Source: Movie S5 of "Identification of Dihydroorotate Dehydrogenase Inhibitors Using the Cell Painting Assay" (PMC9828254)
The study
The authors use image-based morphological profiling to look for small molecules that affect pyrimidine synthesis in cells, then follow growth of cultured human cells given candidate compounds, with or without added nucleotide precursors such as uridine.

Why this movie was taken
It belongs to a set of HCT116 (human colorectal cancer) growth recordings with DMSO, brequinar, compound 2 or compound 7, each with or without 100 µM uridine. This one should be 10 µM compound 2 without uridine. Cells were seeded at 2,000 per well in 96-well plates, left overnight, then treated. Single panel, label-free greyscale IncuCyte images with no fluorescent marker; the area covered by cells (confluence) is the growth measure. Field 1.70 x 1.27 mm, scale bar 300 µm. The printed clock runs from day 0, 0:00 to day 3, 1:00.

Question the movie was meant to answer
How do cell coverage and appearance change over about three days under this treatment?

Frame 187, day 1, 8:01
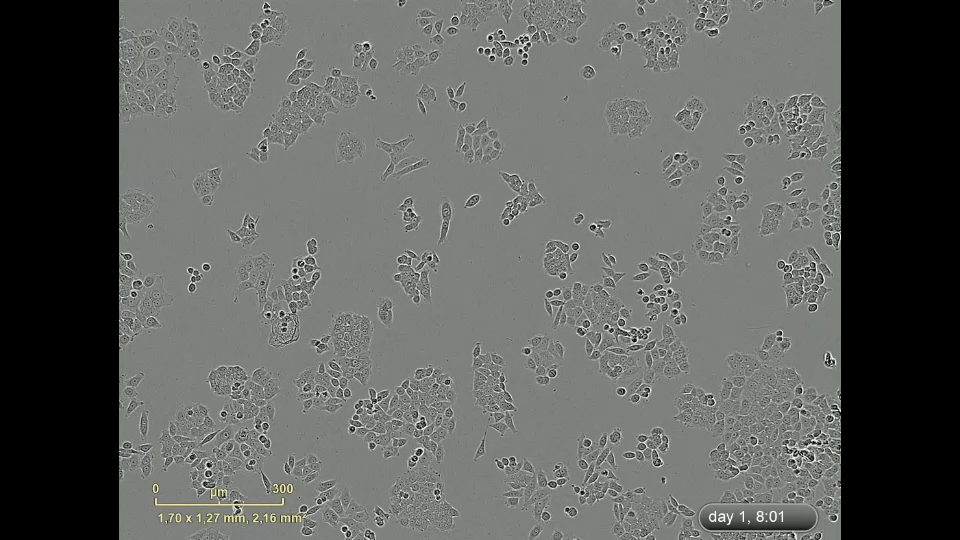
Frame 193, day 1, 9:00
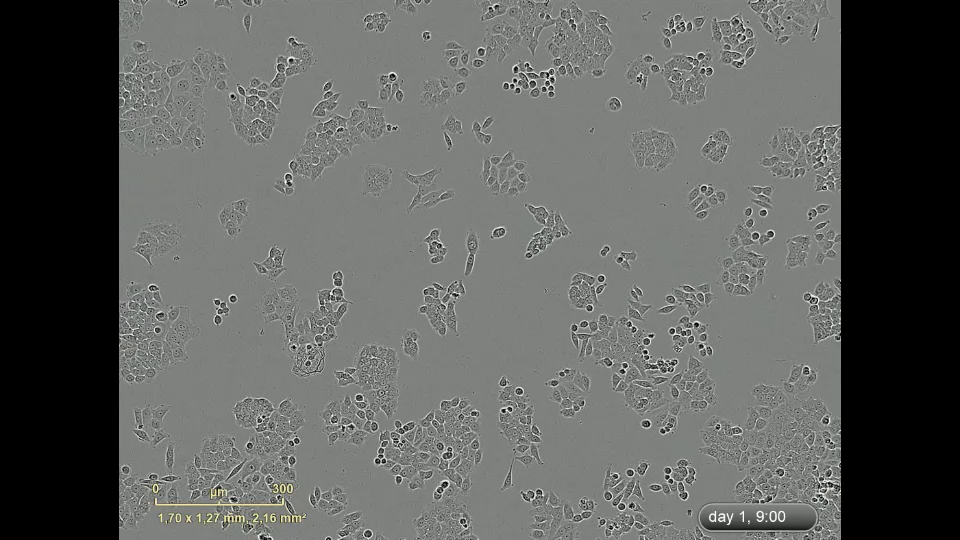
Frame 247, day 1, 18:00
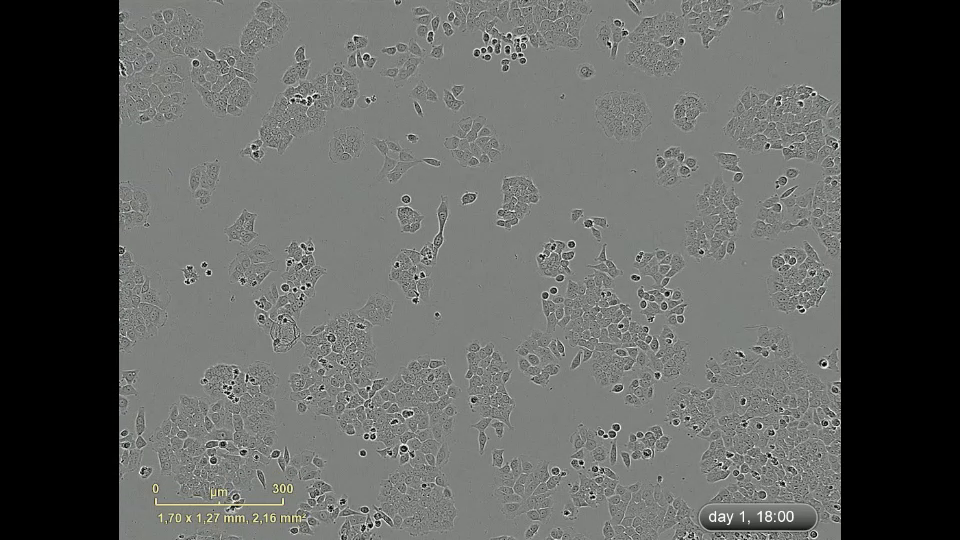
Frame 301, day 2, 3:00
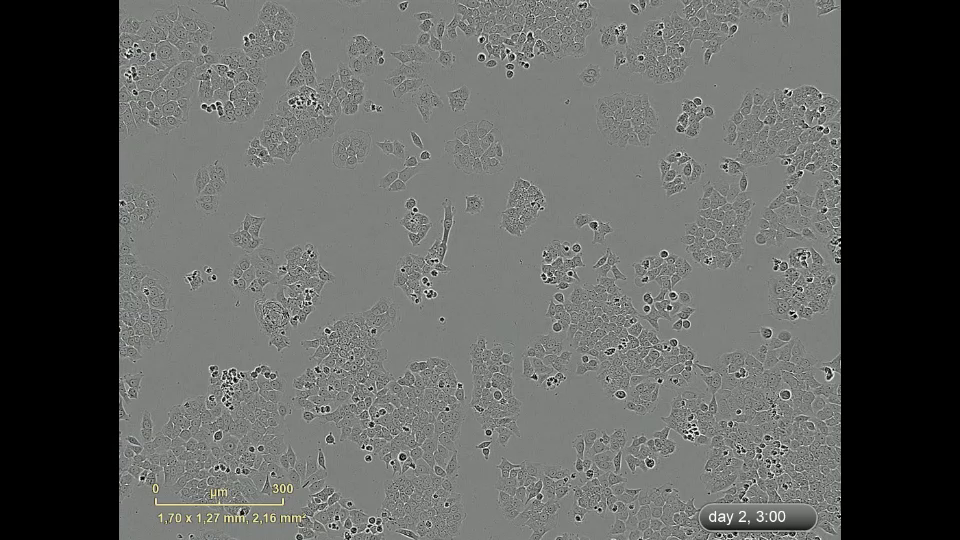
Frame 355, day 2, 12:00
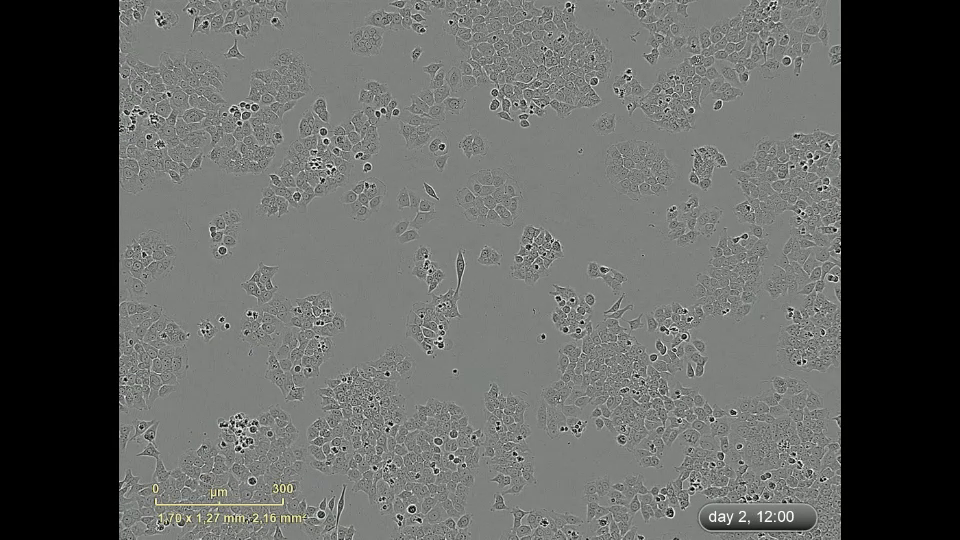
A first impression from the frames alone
Two separate islands stop dividing together, pause for more than a day, then resume rounding within about an hour or two of each other. Frames, from hourly inspection: both islands lose rounding by about day 1, 8:00. They widen with little change in cell number, show one rounding event on day 2 morning, then regain rounding from about day 2, 16:00 and 17:00. The looser one goes from about 17 to about 22 cells. Established: pyrimidine shortage can hold cells in S phase. Inference: near-coincident restart in unconnected islands suggests either a shared cue (compound loss, metabolic adaptation, nucleosides released by dying neighbours) or a shared slow S-phase timer set by simultaneous arrest. The restart follows the build-up of dead-looking bodies elsewhere, so corpse-derived nucleosides are a conceivable source, but order alone does not show cause. Two islands are too few to exclude chance.

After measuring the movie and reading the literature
Some drug-starved cell islands pause, then divide again
In one well, most likely treated with brequinar, 5 of 10 scored groups of cancer cells stopped dividing for 30 to 42 hours and then divided again, but their restarts were spread over about 9 hours and the other groups followed different schedules, so a shared restart signal is not shown.

HCT116 cells short of pyrimidines flatten and stop covering the dish. The finding says two separate islands fall silent for more than a day and then divide again almost together. Hourly drift-corrected crops confirm the times in both. The looser island last divides at h24-26 and rounds again from h63; the tighter one last divides at h22-25, has one round cell at h55, and rounds again from h64. Pairs of daughters show that much of this is mitosis, although dead bodies appear too.

The label needs correcting: four time points match the brequinar row of Figure S6 by eye, while other movies match compounds 2 and 7 in Figure S7.

Is the restart shared? Of 10 groups scored by eye in this well, 5 show a long silence followed by new rounding. Their first events fall at h55, 55, 56, 60 and 63, so they span about 9 hourly frames, not one or two hours. The other 5 do not fit: one rounds at h39-45 and goes quiet, one divides at h42-45, one has a burst at h31-34 and none later, one has a gap of about 28 h, and one is too full of dark bodies to time. Transient rounding over the whole field stays flat at about 50-60 per 6 h, although the same detector shows a steep fall in the compound 7 movie. A strong well-wide release is therefore not seen; a weak cue remains possible.

The simplest account is a leaky block and a very slow cycle in small groups of probably related cells. In the two named islands bursts lie about 43-45 h apart, against 14-16 h in the single growing island scored, where bursts are also in step. Whether islands that stopped first restart first is unproven: with five islands the correlation is not significant, and it weakens to r = 0.35 if the h55 event counts. Cells were not tracked individually, groups were not chosen blind, and no marker shows cycle phase. The pattern is not repeated in the compound 2 or 7 movies, where watching ends too early to decide for the silent islands.

The source paper plots confluence only. Early-S arrest after DHODH inhibition in HCT116 is known, and A549 work cautions that brequinar's delay need not be all S phase. What remains new is island-level timing from one well: real, but modest. Fresh inhibitor on day 2 with a cycle reporter and blind lineage scoring would decide between a slow cycle and recovery.

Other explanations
1. Chance: unsynchronised slow cells, with the pair picked because it matched, about 25%. For: 5 of 10 groups do otherwise; non-significant correlation; unblinded choice. Against: several successive events after long silence in each of the five.

2. A shared cue (drug loss, adaptation, nucleosides from dead cells), about 15%. For: five quiet islands first resume within h55-63, after dead bodies accumulate. Against: whole-field transient rounding flat; the corpse-rich upper-right colony shows no new burst; the left island is quiet again after h62. A weak cue is not excluded.

3. Late rounding is mainly death, about 5%. For: persistent dark bodies in the tighter and flower islands. Against: pairs that flatten in the looser and left islands.

4. Image artefact, under 1%: hourly images distinct, drift corrected.

The rest is unassigned.

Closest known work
Nearest opened: PMC7007433. DHODH inhibition by leflunomide, 72 h, in MCF7 and HCT116: replication stress, early-S arrest, rescue by uridine. Same target and, in part, cell line; different inhibitor, population assays, no renewed division timing in the passages read.

PMC9359916 (opened). A549: nucleotide imbalance slows S phase in live imaging and cells enlarge without dividing; brequinar prevented EdU incorporation by 96 h with less S accumulation than guanine. Same kind of slowed cycle; different cell line, mainly guanine. It warns against calling brequinar's delay purely S phase.

PMC9828254 (source, opened): same recordings, confluence only.

PMC6303304 (abstract only): cycle times and sister correlations under a drug. PMC5762515 (abstract opening only): S arrest after DHODH loss in melanoma.

Left as new: only the island-level timing of re-division in one brequinar well. Six searches found no report of it; they are not exhaustive.

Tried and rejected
Strong field-wide restart: rejected, transient rounding flat. The detector is impure, so it gives trends only. Timer from last-versus-next division: not established. My first comparison of 36-42 h with 14-16 h was not like for like: the first is last-to-first silence, the second burst-to-burst; on the same last-to-first measure silence in the growing island is only about 4 h around h30-34. Fixed length of 36-42 h: dropped, because the tighter island's first event gives 30 h and the left-edge island about 28 h. Bottom colony unscorable. Compound 2 label rejected by Figures S6 and S7. Drift and repeated frames checked.

